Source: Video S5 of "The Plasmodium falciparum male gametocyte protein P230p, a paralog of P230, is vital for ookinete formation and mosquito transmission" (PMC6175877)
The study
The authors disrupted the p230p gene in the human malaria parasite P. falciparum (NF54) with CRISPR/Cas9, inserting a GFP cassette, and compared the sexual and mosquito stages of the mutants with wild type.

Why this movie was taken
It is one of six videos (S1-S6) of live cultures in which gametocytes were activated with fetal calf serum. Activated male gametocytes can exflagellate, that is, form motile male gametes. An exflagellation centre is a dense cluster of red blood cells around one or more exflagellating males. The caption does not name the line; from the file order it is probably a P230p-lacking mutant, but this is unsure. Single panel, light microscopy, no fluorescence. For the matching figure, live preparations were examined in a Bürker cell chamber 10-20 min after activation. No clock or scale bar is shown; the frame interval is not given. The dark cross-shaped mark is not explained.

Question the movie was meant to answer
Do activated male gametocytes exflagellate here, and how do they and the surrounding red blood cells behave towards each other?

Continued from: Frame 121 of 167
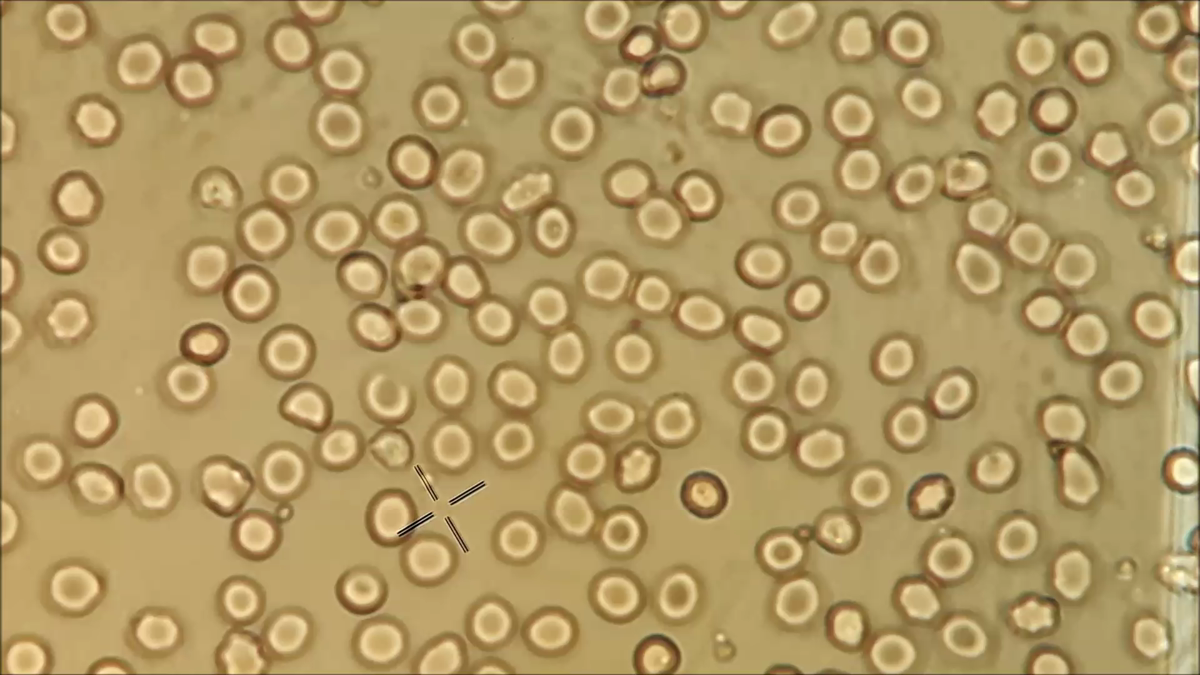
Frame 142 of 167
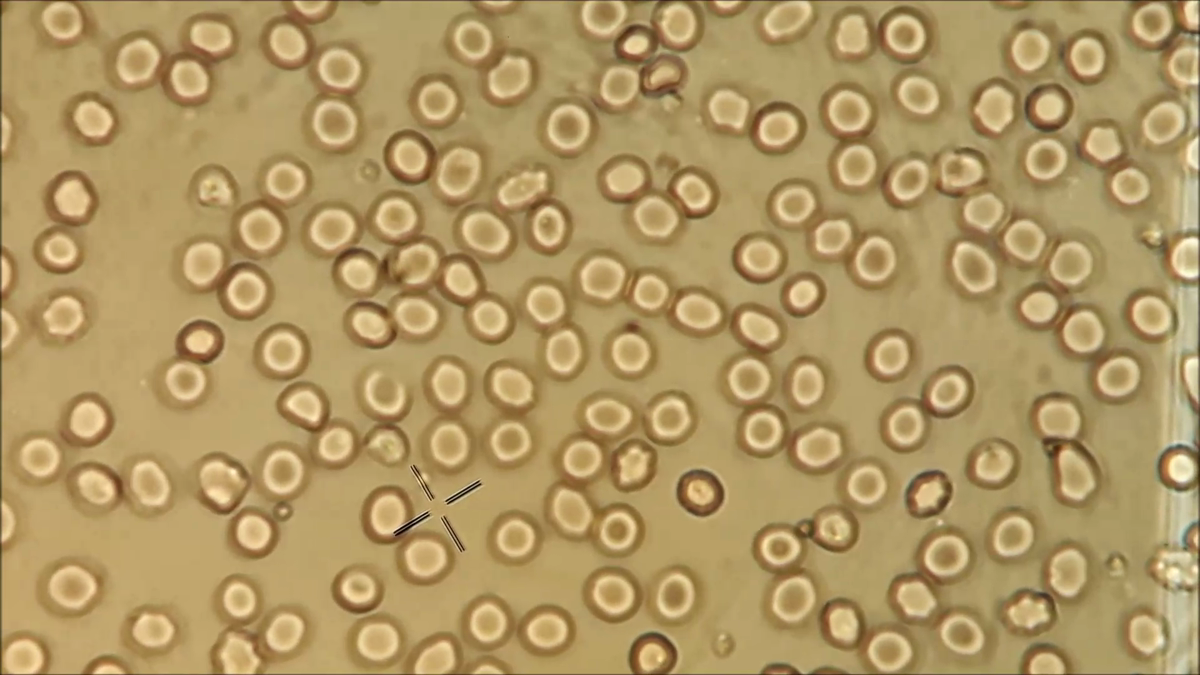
The suspected male left of centre now moves around one red cell instead of staying in the gap below it. Its dark material starts under the lower rim of the upper-right cell, stretches toward the lower-left, then climbs that cell's left side. Around frames 131 to 137 it shows itself as a rounded, pale-centred body about half as wide as a red cell, with a dark edge, lying over the cell's left side. A dark spot then crosses part of the cell's face, and the material ends as a streak between the two upper cells, leaving the original gap clear.

A rounded body with dark material at its edge fits a male's residual body carrying haemozoin. One that changes shape and path while the red cells beside it stay put is hard to explain as drift. Attached, beating gametes probably drag it along. Staying beside the same cell could mean brief, weak contact or simply crowding. No flagellum is clearly resolved.

In the upper cluster, the lower dark cell tips from a round face to a flatter one, and the body below it still changes form, though more gently than in its liveliest phase. Neither site gains a red cell, so likely motility still comes without clustering.

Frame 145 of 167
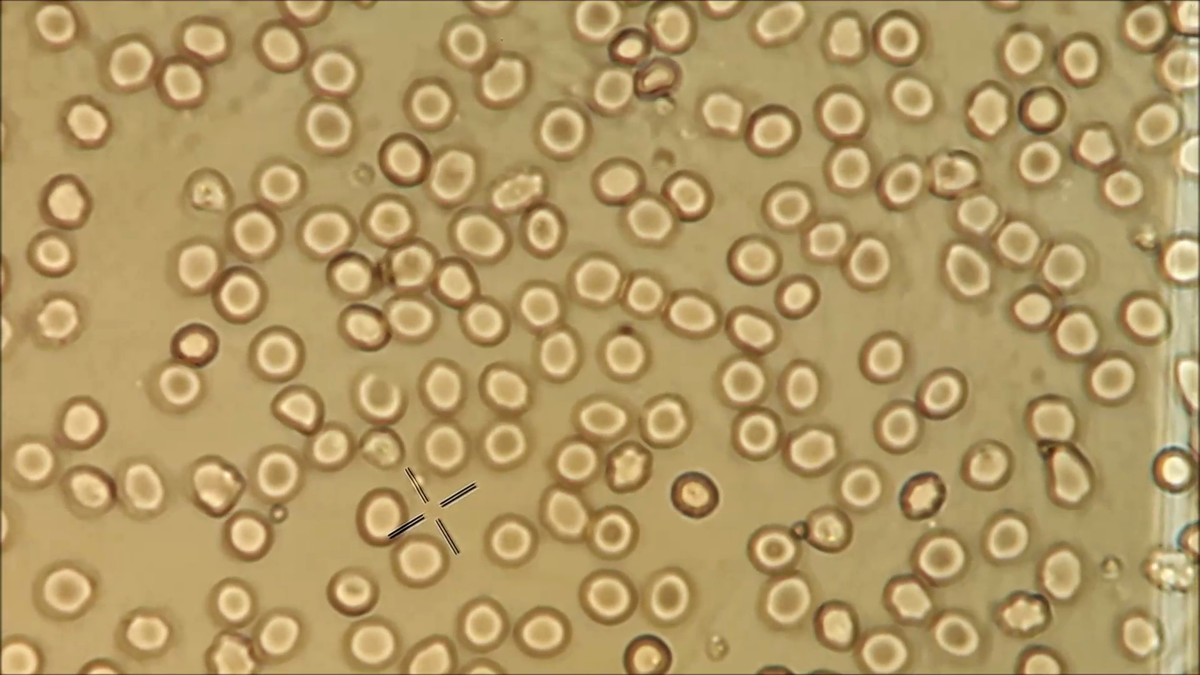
The suspected male left of centre holds its new position beside the upper-right red cell rather than returning to the gap below. Over these few frames its dark material remains wedged between the two upper cells, while the shading it cast over the left side of the upper-right cell eases and that cell's pale face looks more even. The parasite body may be slipping off the cell's face into the space beside it, although a slight tilt of the red cell could look the same. The bordering cells keep their spacing, and no flagellum is resolved.

The lower dark cell in the upper cluster barely changes, so its rocking is intermittent or slow here and gives no new support for a second male.

Red cells away from both sites, including the sparse left side, shift together with the cross mark. None is drawn toward either site, but so short an interval says little about binding.

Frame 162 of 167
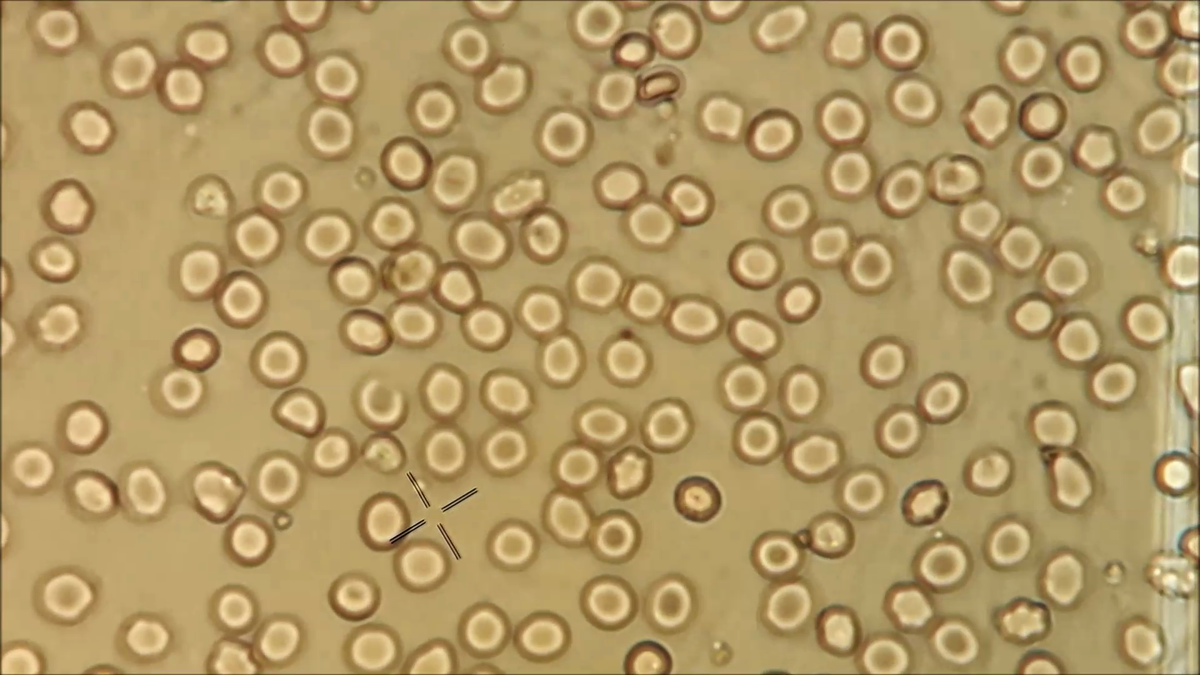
The suspected male left of centre climbs back over the upper-right red cell. For most of the interval its dark material stays wedged between the two upper cells, narrowing and broadening in place. It then moves late and quickly, so that by the end that cell's face is dark and mottled and only a little streaky material remains at its left edge. Repeated returns to the same cell could reflect weak, reversible contact, or simply confinement by close neighbours. The bordering cells keep their places apart from the shared drift, so the force, probably from attached beating gametes, still moves mainly the parasite itself. No flagellum is resolved.

In the upper cluster, the lower dark cell tips from a folded profile to a flat one with a bright central bar. The small body below it changes from an arched, crescent-like form to a compact dark oval and moves nearer the cluster, with bright specks shifting beside it. This continued change fits a second male, weakly active compared with earlier, though a turning particle is not excluded.

No red cell joins either site: likely motility continues without visible clustering.

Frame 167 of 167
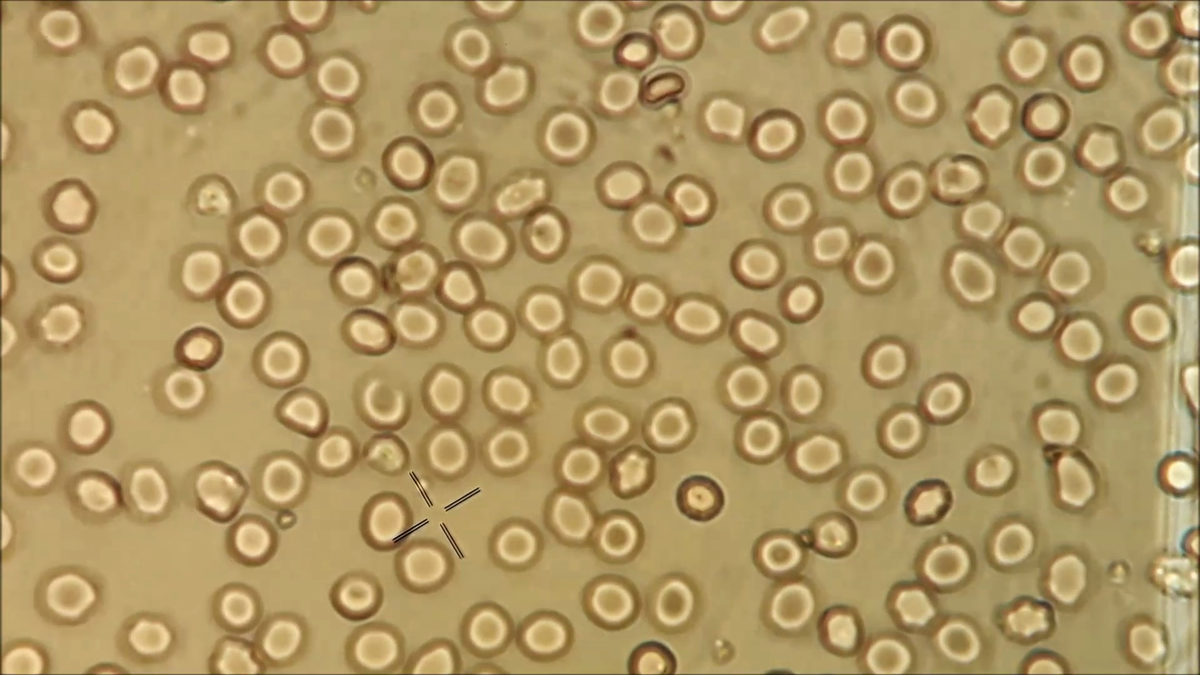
The suspected male left of centre is still active as the movie ends. Its dark material, spread over the upper-right red cell's face at first, draws back toward that cell's left edge and ends as darker streaks between the two upper cells, while the face clears partly. The bordering cells keep their places apart from the shared drift, so attached, beating gametes probably still tug mainly on their own residual body. Each return to this cell has been reversible, which fits weak contact or crowding better than firm attachment.

In the upper cluster, the lower dark cell tips from a flat, barred profile to a slanted, folded one. The small body in the medium below it goes from a compact oval to a slanted wedge. It has ended nearly one red-cell width to the side of where it began, after a long spell of rapid reshaping, so a second male is now fairly plausible, though not proven.

No red cell joins either site. Over the whole movie, exflagellation is likely but without a resolved flagellum, and no exflagellation centre forms. That pattern fits impaired red-cell binding, but the unnamed line and lack of a wild-type comparison prevent attributing it to P230p loss.

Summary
Activated male *P. falciparum* gametocytes are known to round up, leave their red cell, replicate DNA three times and release up to eight flagellated gametes. Wild-type males usually gather red cells into a dense cluster. Here, red cells start dispersed, in pairs and short chains (frame 1). Left of centre, dark material, probably haemozoin in a male's residual body, repeatedly spreads and condenses between red cells (frames 16-121). It overlaps the upper-right cell briefly near frame 111 and clearly as a rounded body at 131-137, then keeps moving off and onto that cell to frame 167. Attached, beating gametes are the likely motor, because the bordering red cells keep their mutual spacing to within about a tenth of a cell width; only the lower-left one turns, by roughly 20 degrees. Below the upper cluster, a second small body with a dark crescent changes shape rapidly, most from frames 37 to 101, and shifts by nearly one red-cell width. One dark cell above it rocks from tilted (1) to flat (44), capped (101), folded (142) and slanted (167). Chains elsewhere keep their members. No flagellum is resolved, the intervals are unknown, and no exflagellation centre forms.

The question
The movie answers this partly. Exflagellation is likely but unproven: the left body (frames 1, 44, 101, 131-142, 167) and, less certainly, the body below the upper cluster (16, 44, 72-101) change shape and place beside nearly still neighbours, yet I resolved no flagellum or released gamete. The red cells' behaviour is clearer. None is visibly recruited to either site from frame 1 to 167, so neither meets a published criterion for a centre, an exflagellating male with more than four tightly associated red cells [PMC2851734]. The suspected males move mainly themselves. Companion videos give context: in S2, two dense clumps of red cells are present and at least one churns vigorously, whereas S4 and S6 show small, restless, dark-marked bodies like these without dense clumps. This pattern fits motility with weak red-cell binding. In other work, *P. falciparum* males lacking P230, the paralogue of P230p, bind red cells poorly and form fewer centres, whereas loss of P230p in *P. berghei* had no observable effect on fertilisation [PMC2851734]. This movie cannot assign the pattern to P230p loss, because its line, and those of the companion videos, are unnamed here, and it may be too short for a cluster to form.

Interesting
First, the dark cell in the upper cluster turns repeatedly while its neighbours stay put (frames 44, 101, 142, 167), and beads appear and vanish between it and the active body below (frames 51-101). Gametes of a second male may reach and twist one red cell without recruiting others. Confidence is low to moderate; high-speed phase contrast with a tubulin or DNA dye would show whether an axoneme links them.

Second, a small round body in the lower right lies against one red cell at frame 1, swings toward the neighbouring cell and by frame 118 sits between the two, apparently touching both, remaining there at 167. It could be a merozoite, vesicle or platelet changing contacts, or a particle diffusing. Confidence in the movement is moderate, in its identity low; DNA and platelet stains, with particle tracking, would separate these.

Third, pale, granular round bodies, including one at upper left and one beside the cross, persist without obvious motility. They may be emerged female gametes, unproductive males or lysed cells. Confidence is low; live staining for the female surface marker Pfs25 and for DNA would test this.

